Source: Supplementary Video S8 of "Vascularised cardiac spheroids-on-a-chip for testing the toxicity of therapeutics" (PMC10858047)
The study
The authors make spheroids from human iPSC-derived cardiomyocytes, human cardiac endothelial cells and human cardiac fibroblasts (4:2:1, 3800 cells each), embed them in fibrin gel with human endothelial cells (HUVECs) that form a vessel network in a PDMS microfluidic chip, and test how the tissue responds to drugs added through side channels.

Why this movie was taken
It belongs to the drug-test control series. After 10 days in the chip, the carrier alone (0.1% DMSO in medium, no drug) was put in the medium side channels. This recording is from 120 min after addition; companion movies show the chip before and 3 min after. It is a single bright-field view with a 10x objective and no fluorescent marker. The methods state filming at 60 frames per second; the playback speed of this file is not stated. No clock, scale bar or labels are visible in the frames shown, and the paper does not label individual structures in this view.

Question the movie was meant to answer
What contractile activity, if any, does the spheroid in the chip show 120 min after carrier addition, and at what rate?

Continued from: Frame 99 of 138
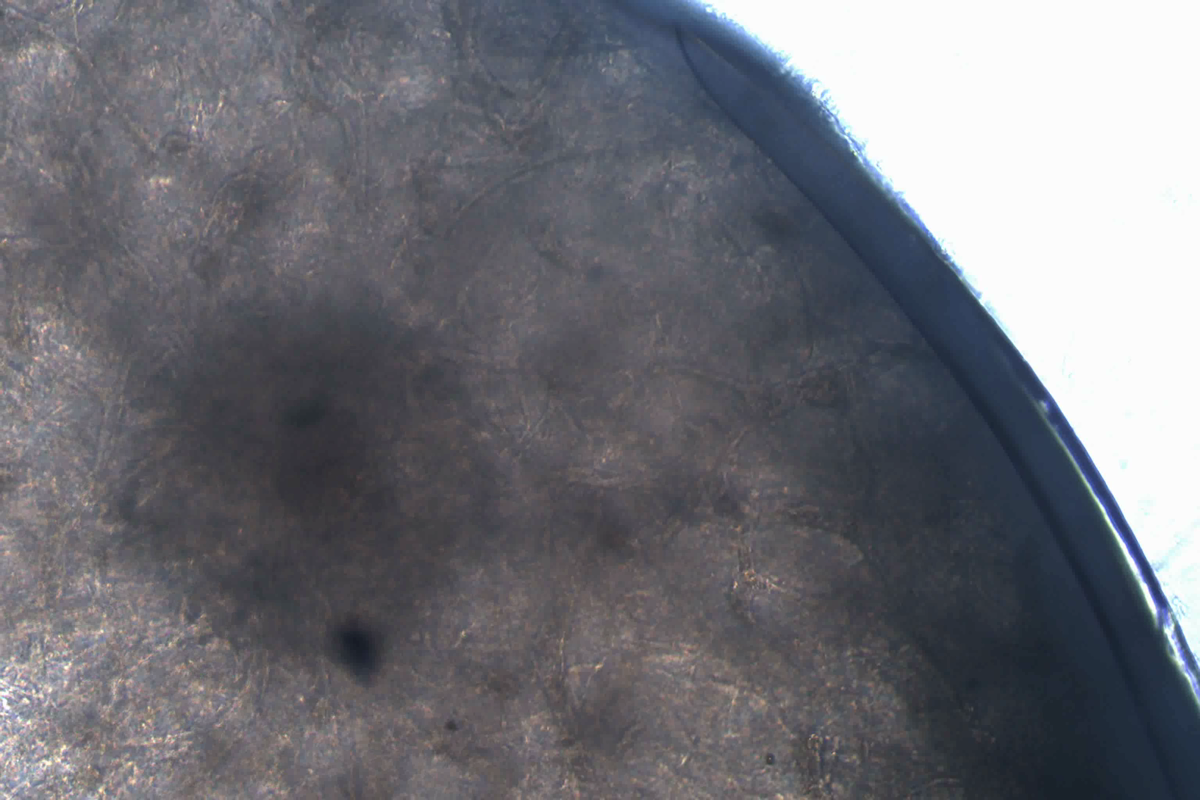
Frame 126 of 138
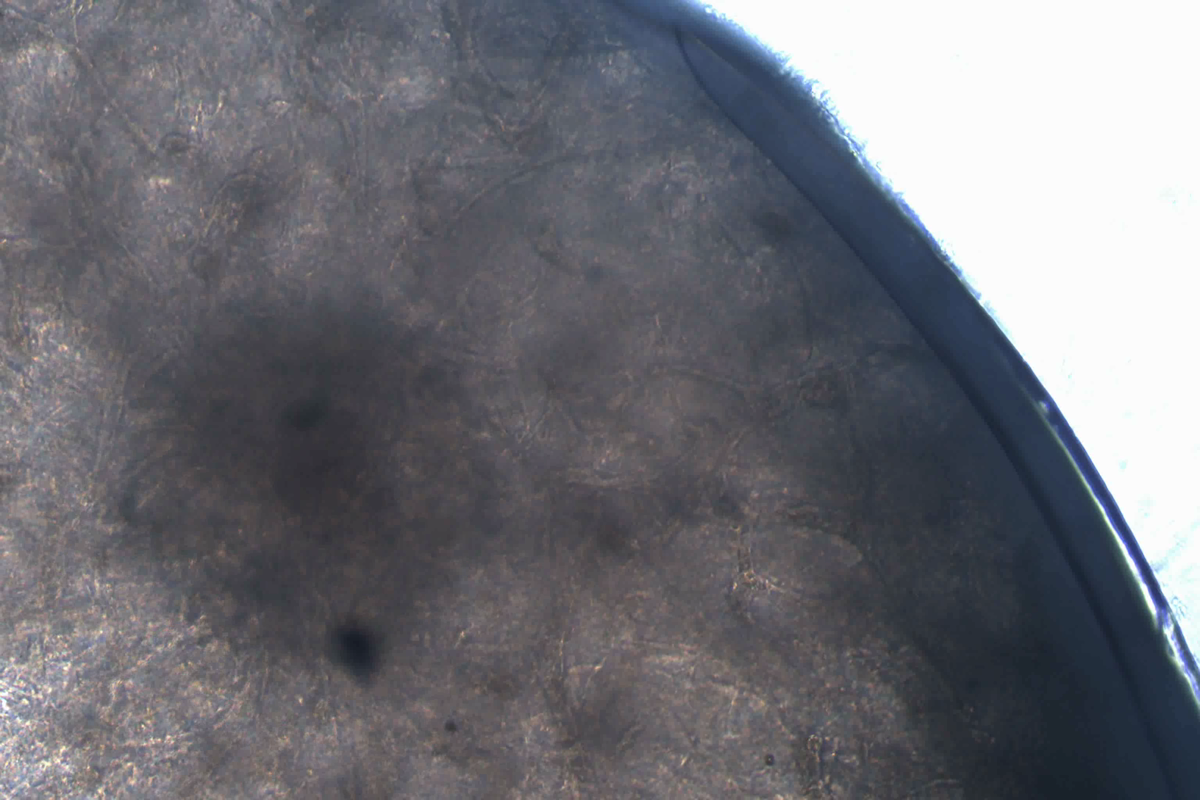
The spheroid maintains its rhythm, contracting at about frames 104, 111, 118 and 125, and at frame 126 it has just begun to relax. The crisp and soft phases of the flank texture follow this cycle, as the tissue is drawn in and released. Spacing is again 5 to 7 frames, and the beats are neither fading nor strengthening.

Sustained, coordinated beating means that enough cardiomyocytes remain excitable and contractile, and well enough joined, to deform the gel 120 min after the carrier was added. It does not show that every cell is healthy. Whether the carrier changed the rate depends on comparison with the recordings made earlier.

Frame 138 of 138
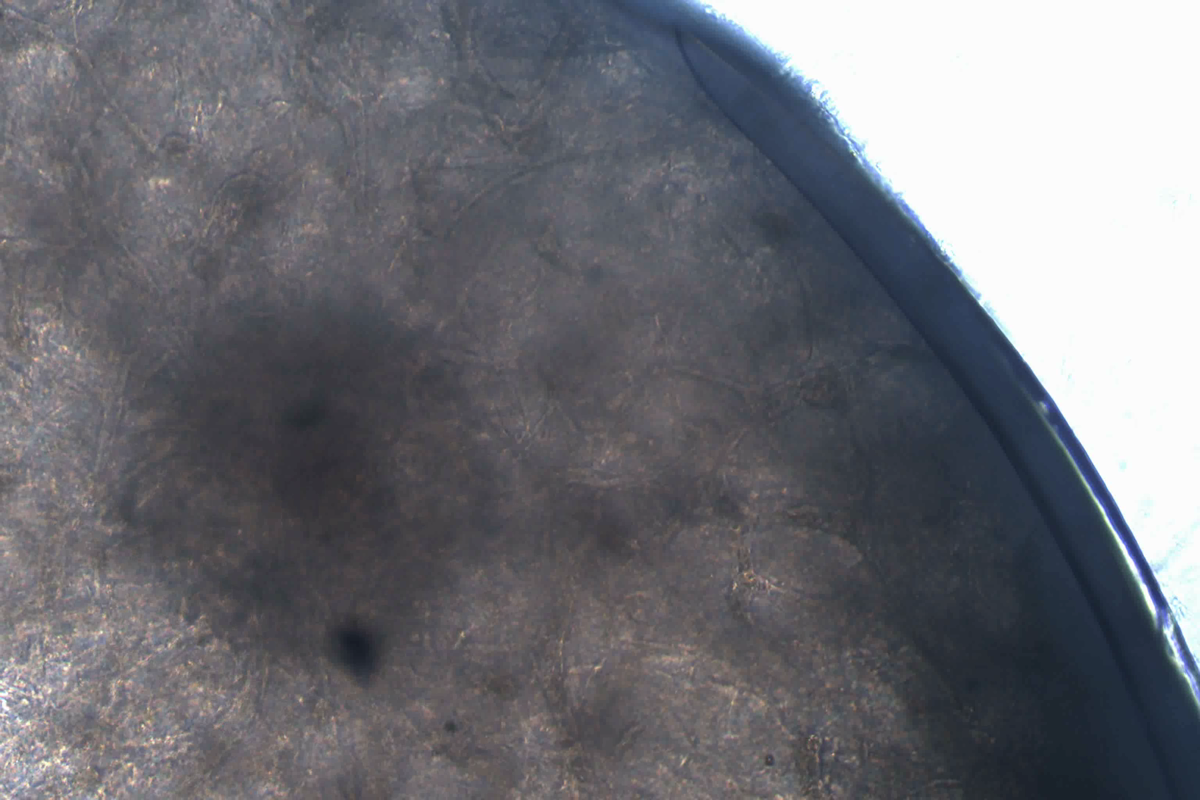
The spheroid ends the recording still beating. It contracts at about frame 132 and again at the final frames, so the last image again shows shortened muscle. The flank texture and gel are drawn in once more, with little change in strength since the first beats.

Across the movie I count 21 contraction onsets, about 6.5 frames apart, with most intervals between 6 and 7 frames. Intrinsic pacemaking, excitation-contraction coupling and force transfer to the fibrin therefore persist after 120 min with 0.1% DMSO. A rate in beats per minute needs the true frame interval: 60 frames per second would give an implausible 9 Hz, whereas 0.3 to 2 Hz would mean that the 138 frames span about 10 s to a little over a minute. The movement alone does not show which ion channels set this pace.

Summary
The tissue is a spheroid of iPSC-cardiomyocytes, cardiac endothelial cells and fibroblasts in a cell-filled fibrin gel. In beating tissue of this kind, action potentials spread through gap junctions, calcium release drives sarcomere shortening, and the spheroid pulls on the gel attached to it. Calcium reuptake then lets it relax.

This cycle is present throughout. From frame 1 to frame 138 the spheroid contracts 21 times, for example at frames 8, 27, 53, 85, 99 and 125. At each beat the flanks, the compact dark body and the neighbouring threads are drawn toward the mass, usually within one or two frames, then return over two to three frames and rest. The movement is small, about 0.25% of the spheroid's width at the most mobile flank, and too subtle to see easily by eye. It weakens with distance and is almost absent at the chamber border, so it is muscle pulling on gel and not movement of the chip. Beat strength does not fade.

A slow one-way shift of tissue and chamber edge together runs beneath the beats. This is probably stage or chip drift.

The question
Yes for activity, partly for rate. The spheroid beats regularly 120 min after carrier addition, once every 6.5 frames or so, with most intervals 6 to 7 frames. At 60 frames per second this would be about 9 Hz, far above spontaneous rates of 0.33 to 1.26 Hz (PMC12900431) or around 2 Hz (PMC7033479) in other iPSC-cardiomyocyte spheroids, so the file probably does not play at the filming rate. Near-repeated frames, about one in four, support this. Beats per minute cannot be given without the true frame interval.

The companion recordings share the same pattern of repeated frames, so their rates can probably be compared. The interval is about 6.0 frames before addition, 12.3 at 3 min and 6.5 at 120 min. The rate therefore roughly halves soon after addition and returns to about 90% of its starting value. With one preparation, the early slowing could come from handling, cooling or fresh medium as well as from DMSO.

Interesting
1. The beat pulls gel well beyond the spheroid, with inward movement still measurable more than one spheroid width from its centre. Fibrin and the cells in it probably form a connected elastic network that could stretch nearby vessels rhythmically. Confidence in the reach is high, in any effect on vessels low. Fluorescent beads in the gel, with CD31 staining and perfused dextran, would show whether vessels are strained.

2. Contraction does not converge on the centre of the mass but mainly on its lower part, near the compact dark body, and the opposite margin moves slightly outward. Active cardiomyocytes may be unevenly distributed, or the gel may restrain one side more. Confidence is low to moderate, because the view is a defocused projection. Calcium imaging with cardiomyocyte staining and optical sections would separate these.

3. The compact, very dark body at the margin moves with every beat, about half as far as the most mobile flank. It is therefore mechanically linked to the beating tissue or the gel it pulls, which argues against loose debris; it could be a dense or dead-cell cluster. Confidence in its identity is low. Live/dead and nuclear staining would test it.

